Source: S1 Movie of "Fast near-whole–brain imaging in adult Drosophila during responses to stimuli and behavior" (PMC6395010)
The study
The authors use light field microscopy to record calcium or voltage signals from nearly the whole brain of head-fixed adult flies that can still move their legs on a ball, and map activity during stimuli and spontaneous behavior.

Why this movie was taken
It is one of two stimulus examples (odor here). GCaMP6F, a calcium sensor that brightens when calcium rises, is expressed pan-neuronally. The left panel appears to be the brain: a maximum projection of the reconstructed volume, preprocessed (motion correction, subtraction of slow background, denoising), so brightness mainly shows change rather than raw fluorescence. The right panel appears to be the simultaneous infrared-lit view from a camera in front of the fly, with the ball below. A white square marks a puff of ethanol odor. The z-axis is 19 degrees from the anterior-posterior axis. No clock or scale bar is visible in the two frames seen; the playback interval is not stated. The left panel is black in the last frame; the reason is not stated.

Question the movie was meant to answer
Does neural activity change when odor is presented, where in the brain and when, and what is the fly doing meanwhile?

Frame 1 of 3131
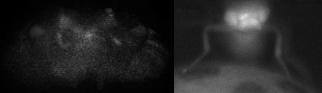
The brain of an awake adult fly is being recorded while its legs stay free to walk on a ball. Nearly all its neurons carry GCaMP6F, which brightens when spiking or synaptic input opens calcium channels and calcium rises, with a decay of tenths of a second, so the signal is a smoothed trace of firing summed over dense neuropil.

From other work, ethanol vapour would be detected by receptor neurons on the antennae and maxillary palps, whose axons converge on glomeruli in the antennal lobes; projection neurons then carry the signal to the mushroom body calyces and lateral horns. The puff tests whether this route, and regions beyond it, respond, and whether the fly moves, since walking itself is known to raise activity broadly.

No odor marker is present, so this is baseline. The brain is quiet but not silent: activity is weak and grainy, with modest patches near the dorsal midline and on either side of it. Because slow background has been subtracted, dim regions are places where calcium is not rising much, not places without neurons. These patches probably reflect spontaneous firing, though residual noise could contribute. The forelegs are planted almost symmetrically on the ball, a posture compatible with standing, but one frame cannot exclude a step in progress.

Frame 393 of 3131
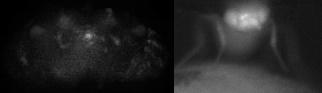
The fly is moving spontaneously, with no odor marker yet, so this is baseline activity in a behaving brain. One foreleg leaves its wide stance, is drawn in under the body, lifts or foreshortens, reaches nearly to the midline and is placed again, while its partner stays closer to its starting position. The ball's dark spots lie differently each time, so the legs are turning it, probably by walking, perhaps with a turn. The earlier hint of standing does not describe this interval.

Near the dorsal midline, calcium flickers but is mostly stronger than at the start, and small patches come and go at the lateral edges, probably in the optic lobes. Motor-related input or arousal could drive this, as could visual motion or spontaneous firing; this interval cannot separate them. No brain-wide surge accompanies the movement. Several other patches, including the loop beside the midline, keep their place and shape, so they may be steady residual fluorescence rather than the firing I suggested earlier.

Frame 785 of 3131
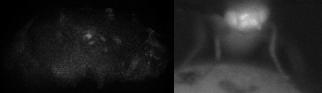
The fly steps, stands still and walks again before any odor, and its spontaneous brain activity changes with these states. One foreleg is repeatedly planted, swung inward and lifted or foreshortened, while its partner moves less. Midway, both forelegs and the ball's spot stay put for at least fifty frames, a real pause, before the ball turns fast again.

The midline calcium focus fades early, while the fly still steps. During the pause, diffuse ventral calcium and the ventral part of one optic lobe also weaken, while a ventral spot and a thin oblique line beside that optic lobe light up. The loop beside the midline and the rounded dorsolateral patches persist through the pause. As walking resumes, the ventral brain, the optic lobe and then the focus recover, whereas the loop and patches dim, the patches to about half.

Walking-related input or arousal probably drives the ventral and optic-lobe recovery. The loop varies after all, which weakens my suggestion of steady residual fluorescence, though drift in the background subtraction could contribute. Similar stepping earlier accompanied bright patches, so leg movement alone does not explain them. Such changes without odor set the variability an odor response must exceed.

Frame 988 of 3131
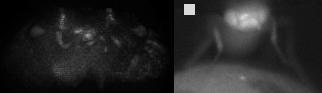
The puff of ethanol begins, and activity then rises on both sides of the dorsal brain. Beforehand, calcium is concentrated in the midline focus. When the odor marker first shows, the pattern has barely changed; later in the puff, the rounded dorsolateral patches appear on both sides, the dorsal columns brighten, and the loop and area beside the midline light up. A lag fits odor travelling to the antennae, then GCaMP6F's rise time.

From their position, the dorsolateral patches are probably the lateral horns and the columns perhaps mushroom body vertical lobes, both targets of the olfactory pathway; the loop might be a tract feeding them. The ventral brain, where antennal lobes would be expected, shows no clear change.

The fly steps before and during the puff, and similar foreleg postures earlier came with dark patches, so leg position alone is a poor explanation. But the patches and loop were also active without odor, so coincidence with a spontaneous shift remains possible until the response is seen to repeat.

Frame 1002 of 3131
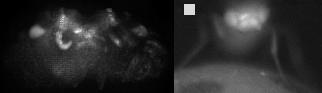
The odor-period activity climbs steeply and is still climbing when this interval ends. The loop, the presumed lateral horns and the dorsal columns brighten together, with the odor marker on throughout; the loop gains close to half again within about ten frames. Such a joint rise fits shared, continuing olfactory drive from projection neurons, with GCaMP6F adding its own smoothing. Activity also spreads through the dorsal brain between column and midline, and just ventral to the midline focus, perhaps as neighbouring neuropils are recruited.

The brighter column and loop now look like one bent structure rising in step, so they are more probably the mushroom body's vertical and medial lobes, formed by branching Kenyon cell axons, than the feeding tract I suggested. The loop ends well short of the midline, however, where medial lobes would be expected nearly to meet, so a tract is not excluded. The response is bilateral but uneven, probably partly because of tilt or imaging depth. Any antennal lobe change remains unclear, since the ventral signal carries a reconstruction grid.

The fly keeps stepping and turning the ball. Calcium climbs through different leg postures, so it does not follow individual steps, though walking-related arousal may contribute.

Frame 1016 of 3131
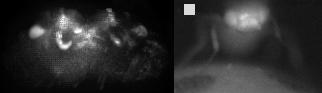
The odor response is still growing in every olfactory center. The presumed mushroom body lobes, both the column and the bent loop, and the presumed lateral horns on both sides brighten by roughly a quarter to a third while the marker stays on, as does the compact spot beside the midline. The parallel growth fits one projection-neuron input rising to both targets, as known from other work, although GCaMP6F smoothing could hide small differences between them. Nothing here shows lateral horns settling before Kenyon cells.

Ventral to the midline focus, activity forms an arch, uneven but gaining in strength. Its shape suggests the fan-shaped body of the central complex, but reconstruction noise makes its outline unreliable.

The forelegs now exchange roles: one comes down from a lifted or foreshortened position and reaches the ball, while its partner leaves its stance and swings outward. The ball's marks shift sideways, compatible with turning. Because lobe and lateral horn calcium climbs through this exchange, it does not track step phase, but walking or turning could still contribute.

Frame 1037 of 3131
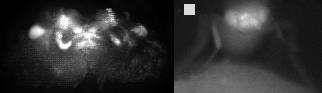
The odor response now spreads most strongly into the brain's midline, while the olfactory centers are still rising. The midline focus brightens by about a third and broadens toward both sides while the marker stays on, and the paired region just ventral to it gains even more. The presumed lateral horns also gain, the weaker side proportionally most, together with the elongated spot across the midline; the presumed vertical lobe rises too. The bent loop gains least, partly because it is nearing display white. The midline's growth after the lobes fits activity passing from olfactory centers to downstream protocerebral neuropils, or slower, state-related input that is building.

The ventral arch becomes more continuous and then brightens on both sides, so it is less likely to be reconstruction noise. The fan-shaped body remains a plausible source, though overlapping depths in the projection prevent a firm identification.

The forelegs go through roughly one alternating step, each reaching the ball in turn, and the ball's dark mark rotates out of view. Midline calcium climbs throughout rather than cycling with the legs, but sustained walking could still contribute.

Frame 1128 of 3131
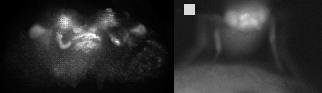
The odor response peaks at different times in different places, then decays while the ethanol marker is still on. The bright presumed lateral horn and the bent mushroom body loop begin losing calcium first, with a small second bump. The opposite lateral horn, the elongated spot on its side and the midline bands keep gaining for several tens of frames before they too turn down. By the end the bright lateral horn is near half its peak, the presumed vertical lobe near three quarters. Projection neurons are known to adapt more than the receptor neurons that drive them (PMC4831330), and feedback inhibition of Kenyon cells could add to this. Subtraction of slow background might exaggerate the decline, and a falling odor concentration cannot be excluded.

The midline's calcium redistributes from a compact focus into curved, stacked bands. This arched, layered form makes the fan-shaped body more plausible, though the upper band could also be the protocerebral bridge, which arches at a different depth. Its later peak suggests that central activity is not simply a copy of the fastest olfactory input.

The forelegs keep changing stance and the ball's dark marks keep shifting, so the decay does not require the fly to stop walking. Continued stepping therefore cannot by itself sustain the peak response.

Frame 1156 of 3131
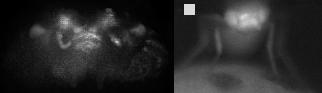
The odor response keeps decaying with the ethanol marker still on, and it now fades everywhere in the dorsal brain. The upper arch, the stacked bands beneath it, the bent mushroom body loop, the presumed vertical lobe and the lateral horns all lose roughly a quarter to a third of their calcium together. The midline's slower decline was therefore a delay rather than a lasting independence, which would fit central neuropils losing drive after their olfactory inputs adapt. With no clock, the fade cannot be compared with GCaMP6F's own decay, and background subtraction could exaggerate it.

The fly makes further foreleg swings, then appears to slow: late on, both forelegs stay planted in nearly the same stance while the ball's dark mark barely moves. From other work, the central complex carries locomotor signals, so slowing might contribute to the end of the fade. The arches and lobes had already weakened while the legs were still stepping, however, so a pause alone cannot explain it.

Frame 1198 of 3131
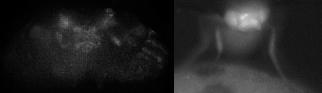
The odor response collapses after the ethanol marker goes off, but not at once. The presumed lateral horns, mushroom body lobes and midline bands largely hold their calcium at first, even as one foreleg swings out and is replanted, and then all fall steeply together. A lag like the one at onset fits residual odor clearing, followed by loss of olfactory drive and GCaMP6F decay. By the end the lateral horns and bent loop are nearly dark, while the presumed vertical lobe stays faintly active.

As the midline fades, it resolves into two stacked arches, and the broad lower one outlasts the upper as a thin band. This strengthens the fan-shaped body reading, with its layers perhaps losing input at different rates.

The steepest fall also coincides with the fly standing nearly still, both forelegs planted and the ball's marks barely moving. Odor removal and lost walking-related drive therefore cannot be separated here. Streaks at one lateral edge, probably optic lobe, persist or strengthen slightly, so the decline is not uniform across the brain.

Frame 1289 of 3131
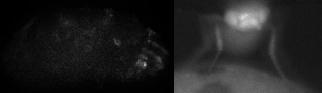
The central brain falls nearly silent after the odor, while one optic lobe becomes the most active region. The presumed lateral horns disappear first and the presumed vertical lobes fade to a trace. The midline fades less smoothly: its compact focus briefly holds or strengthens as the arches blur, then drops sharply, flickers weakly and is almost gone by the end. These brief recoveries are not simple sensor decay, so residual firing probably continues, though background subtraction may deepen the low.

Both forelegs stay planted and the ball does not turn. Diffuse ventral calcium drains away during this stillness, so loss of odor and of walking-related drive remain entangled.

In the optic lobe, a ventral focus appears, grows and persists beside layered streaks. Quiescence is therefore regional, and stepping is not needed for this rise. Spontaneous or visually driven firing could explain it; its one-sidedness may partly reflect tilt. The elongated spot between midline and optic lobe shrinks but stays visible. It brightened and faded with the odor, so its remnant is probably background activity in a structure that does respond to odor.

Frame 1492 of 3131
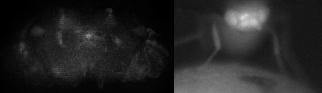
The fly resumes walking without odor, and its quiet central brain switches back on. While the forelegs and ball stay nearly still, the ventral optic-lobe focus gradually weakens and the opposite optic lobe gains calcium. Its earlier one-sidedness was therefore at least partly a difference in timing, not just tilt. Midline activity flickers weakly and briefly forms a small ring, a shape that suggests the ellipsoid body, though noise can mimic it.

The legs then stir and the ball turns. Diffuse calcium rises across the central and ventral brain, the compact optic-lobe focus gives way to a broader pattern, and the midline focus, presumed mushroom body lobes and one presumed lateral horn brighten with it or shortly after.

The first small leg movements come about a dozen or more frames before the calcium rise. Walking-related arousal or motor-related input therefore probably drives this broad activation; in other whole-brain recordings most regions likewise rise after walking starts (PMC10168698). Brain motion could still add to the diffuse ventral signal. Regions active during odor can thus be active without it, so walking could have contributed to that response.

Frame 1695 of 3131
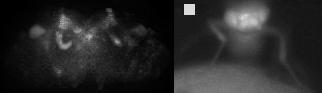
The odor response repeats while the fly stands still: a second ethanol puff drives the presumed lateral horns and mushroom body lobes on both sides. The fly stops stepping shortly after the marker appears, and both forelegs and the ball stay put as the surge begins. About forty frames after onset the loop, vertical lobes and lateral horns brighten steeply together, as does an elongated spot on the opposite side of the midline. The same lag and regions as before make a coincidental spontaneous shift unlikely, and walking is not needed for this rise.

The walk beforehand shows what the brain does without odor. As the legs step and the ball turns, calcium is high in the midline focus and diffusely in the ventral brain. The loop and one lateral horn brighten modestly, dim, then rise again just before the marker, so walking or spontaneous firing can engage them weakly. The puff roughly doubles them from that level.

The diffuse ventral signal and optic-lobe activity fade as the fly stops, before the surge, so this fade probably reflects lost walking drive rather than odor. The midline focus changes little, which sets it apart from the lobes. The antennal lobes remain unresolved.

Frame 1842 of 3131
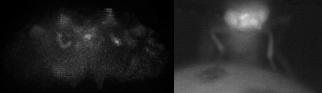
The second odor response peaks and then adapts before the puff ends, as in the first trial, but it is weaker. The presumed lateral horns, vertical lobe and loop reach only about half to two thirds of the brightness of the first puff, and the stacked midline arches do not re-form as bright bands. Such decline over trials could be adaptation or habituation; odor responses of some fan-shaped body inputs are known to decay over repeated trials (PMC9360402).

With the ethanol marker on, the presumed lateral horns and bent mushroom body loop hold a plateau, with the lateral horn on the weaker side gaining early. They weaken clearly before the marker goes off, then drop slightly further just after. Repetition makes adaptation, or a falling odor concentration, more likely than a chance state shift.

Midline activity spreads during the puff, then shrinks to a compact focus that outlasts the lobes, so it probably receives additional input. The elongated spot across the midline keeps brightening through mid-puff and fades proportionally less, so it may combine odor drive with ongoing activity.

The fly, still at first, starts stepping again as the ball turns, and the plateau does not change with it. Later the ball's mark moves little while the legs still adjust, so reduced walking could contribute to the final decline.

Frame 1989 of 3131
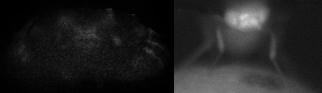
After the second odor response, the olfactory centers rebound briefly without a marker, then the central brain falls quiet as the fly stops walking. The bent mushroom body loop, presumed vertical lobe and lateral horns brighten again as the legs change stance and the ball's dark mark shifts far across. Walking-related arousal could drive this, but residual odor or an odor-offset response could too. The second puff showed that these centers can surge in a standing fly, so the rebound shows at most that walking can add to them.

The ball then barely moves. The lobes and lateral horns stay active at first, then fade together with the diffuse ventral signal. The midline focus again outlasts them, briefly within an X-shaped pattern, before dispersing to a weak haze. One foreleg repositions during the decline without reviving activity, so an isolated leg adjustment is not enough.

Optic-lobe streaks persist on one side, and a patch emerges on the other. Quiescence is regional again, with the optic lobes probably carrying spontaneous or visually driven firing.

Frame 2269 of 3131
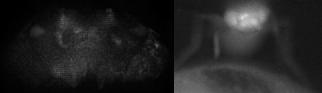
The fly starts walking again without odor, and its central brain moves through two activity patterns. Ball rotation and a changed foreleg stance come first, while the brain is still nearly quiet. Calcium then rises in the midline focus, diffusely in the ventral brain and in one optic lobe's streaks, while the opposite optic-lobe patch fades. That order favors walking-related drive or arousal, though brain motion could add to the diffuse ventral signal.

The midline focus and streaks stay active through varied leg postures. Late on, the pattern changes: the focus shrinks and the streaks weaken, while the presumed lateral horn, bent mushroom body loop and vertical lobe brighten. The fly is still stepping, and no marker is visible.

These are the centers the puffs drive, so lobe and lateral horn activity is not unique to odor; but this rise is less than half as large as the second puff's. What still links them to odor is repeated timing and greater strength. Spontaneous switching, self-generated air movement or residual odor might drive it here.

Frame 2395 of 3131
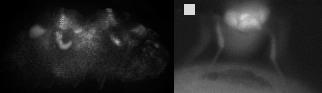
The third ethanol puff drives the olfactory centers again, this time starting in a fly that has paused. The spontaneous lobe and lateral-horn activity eases only partly beforehand, the midline stays weak, and the forelegs and ball are still when the marker appears. Early in the puff the bent mushroom body loop hardly changes, while the elongated spot across the midline gains slightly first. About thirty-five frames after onset, the loop, vertical lobes and both presumed lateral horns rise steeply together and more than double. This delayed surge fits odor travel followed by shared projection-neuron drive. The elongated spot rises with the loop, so it may belong to the opposite mushroom body.

The midline and the spot beside it brighten too, while the optic-lobe streaks weaken and the diffuse ventral signal gains only a little, so this is not uniform arousal.

The forelegs stir slightly before the surge, but the ball stays nearly still as the surge begins and turns only once it is under way. Renewed movement could add to it but does not start it. A third odor-timed repeat, well above the preceding spontaneous pattern, strongly favors odor drive.

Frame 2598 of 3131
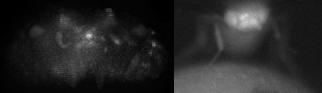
The third odor response adapts while the fly keeps walking, and the brain shifts toward its walking pattern. Both presumed lateral horns and the bent mushroom body loop stay strong at first, then weaken with the ethanol marker still on. The loop and the elongated spot across the midline recover briefly before fading again. Once the marker is off, the loop changes little at first, then drops, repeating the offset lag.

The forelegs keep changing stance and the ball's marks keep moving, before and after odor offset. Lost walking drive, which I could not exclude after the first puff, is therefore not needed for the decline; adaptation, then odor removal, probably suffice.

Diffuse ventral calcium, absent from the initial surge, joins later and persists. The midline focus sharpens as the lobes fade, probably sustained by locomotor or arousal input. Small foci in one optic lobe emerge during the puff, peak around its end, then partly fade, perhaps visually driven by self-motion, though their timing does not establish a cause.

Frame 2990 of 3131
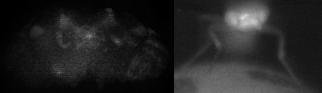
The fly pauses for a long time and then walks again without odor, and parts of its brain follow the pause differently. The midline focus and diffuse ventral calcium weaken while the legs are still adjusting. The forelegs then hold nearly one stance and the ball's mark stays put for about two hundred frames, and the focus disperses into a haze. When the legs shift and the ball turns, both signals return together with a brief brightening of the lobes and lateral horns, and the focus soon weakens again. This supports walking-related or arousal drive to the midline, but not a steady one.

During the stillness itself, the bent mushroom body loop, presumed vertical lobe and one presumed lateral horn slowly brighten. Walking is therefore not required for weak lobe activity; spontaneous Kenyon cell firing, residual odor or a slow recovery in the background subtraction could drive it. Nor does standing still always silence the central brain.

Optic-lobe activity reorganizes too: a patch on the opposite side appears during the pause and fades as walking resumes, so self-motion cannot explain it. A ventral spot brightens with the renewed walking, beside the reconstruction grid, so it is probably part of the diffuse ventral signal.

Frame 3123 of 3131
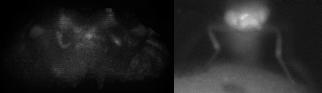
The fly walks on without odor, and its central brain stays in the weak, midline-centered pattern seen in earlier walks. One foreleg goes through swing and stance several times while its partner shifts less, and the ball's marks keep changing place. The midline focus sharpens modestly partway through, then eases back, and diffuse ventral calcium persists. Neither follows individual steps, so a slower locomotor or arousal input is more likely than step-by-step drive.

The presumed mushroom body lobes, the lateral horns and the elongated spot stay active at low levels without surging. Sustained walking therefore does not reproduce the strong joint rise seen with all three puffs, which supports odor as its main cause, although walking and internal state still shape the background.

The ventral part of the streaked optic lobe dims slightly while its more dorsal streaks persist, a small regional change under continued stepping. The ventral spot fades gradually over several tens of frames to its usual weak level, along with the first ventral burst of this walk, so it was probably stronger ventral activity rather than a one-frame artifact.

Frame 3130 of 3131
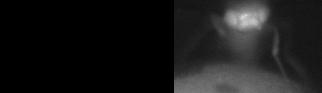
The fly takes one more stride as the brain recording ends. One foreleg leaves its planted stance and is lifted or foreshortened toward the camera, while its partner stays on the ball and the ball's dark mark shifts slightly. The leg and mark then stay the same to the end. A fly pausing would more often rest on both forelegs, so this is probably a held last image rather than a behavioral pause.

The brain signal vanishes everywhere at once, from midline to optic lobes, within two frames. Neural silence would not look like this: earlier declines were gradual and regional, GCaMP6F takes tenths of a second to clear, and even the quietest brain kept a grainy haze. The calcium data most likely just stop here.

The last brain activity seen is therefore the weak, midline-centered walking pattern, and the case for odor drive still rests on the three repeated lobe and lateral-horn surges.

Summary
In this head-fixed fly, GCaMP6F turns firing across nearly all neurons into a smoothed calcium signal. From other work, antennal receptor neurons pass odor information through the antennal lobes to the mushroom bodies and lateral horns. Before odor (frames 1 to 785) the fly walked and once paused, while weak activity shifted between the midline and other regions.

The first ethanol puff (about 952 to 1156) drove the presumed lateral horns and mushroom body lobes together from about 985. They rose in parallel to about 1040; the midline arches and the weaker side peaked near 1087. The response decayed with the marker still on and collapsed after offset, by 1198. By 1289 the fly stood still and the central brain was almost silent, while one optic lobe stayed active.

Walking resumed by 1492 with broader, weaker activity. Puffs at about 1636 to 1840 and 2344 to 2542 repeated the surge at about half to two thirds of its first strength, each beginning in a nearly still fly. Later walking (2990 to 3123) brought no comparable surge. The brain panel goes black at the end, most likely because data stop.

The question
The movie answers partly. Activity clearly changes with odor: about 30 to 40 frames after the marker appears, the presumed lateral horns and mushroom body lobes rise together in all three puffs (from 985, 1681 and 2383), then weaken before it goes off. Midline regions also respond, but less specifically. The fly walked through the first puff, was still when the second surge began and barely moving when the third began, and walked later in both.

The surge therefore needs neither walking nor standing, and the third response declined during continued walking. Walking instead tracks the diffuse ventral signal, which fell in the longer pauses and returned when stepping resumed. Weaker lobe activity also occurred without odor (1525, 2269, 2935). Anatomical names are inferred from position, antennal lobe responses stayed unresolved, there is no air-only puff, and without a clock the lag cannot be turned into seconds.

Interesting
First, the first response is the strongest: lateral horn and lobe peaks fall by roughly a third to a half in puffs 2 and 3, and bright stacked midline arches form only in puff 1. Olfactory adaptation, habituation or loss of novelty could explain it. In the study's light movie the first flash also gives the largest response, so a general effect or slow background subtraction is possible. Confidence is high for the drop on display, low for its cause. More puffs, longer gaps and a novel odor afterward would test it.

Second, in puff 1 the midline arches peak after the loop and bright lateral horn, and the midline focus outlasts the lobes after puff 2 (1842). Arched layers suggest the fan-shaped body, some of whose inputs respond to odor (PMC9360402). Confidence is moderate for the timing, since the weaker-side lateral horn peaks equally late, and low for the identity. Fan-shaped body drivers, with odor delivered during stillness and walking, would test it.

Third, one optic lobe is active while the central brain is quiet (1289), and the active side changes by 1492. The same ventral focus was dim in the pauses before odor and near 2719, so stillness alone does not switch it on. Confidence is moderate that activity is regional, low on cause. Recording in darkness, with the infrared light unchanged, would separate spontaneous from visually driven firing.

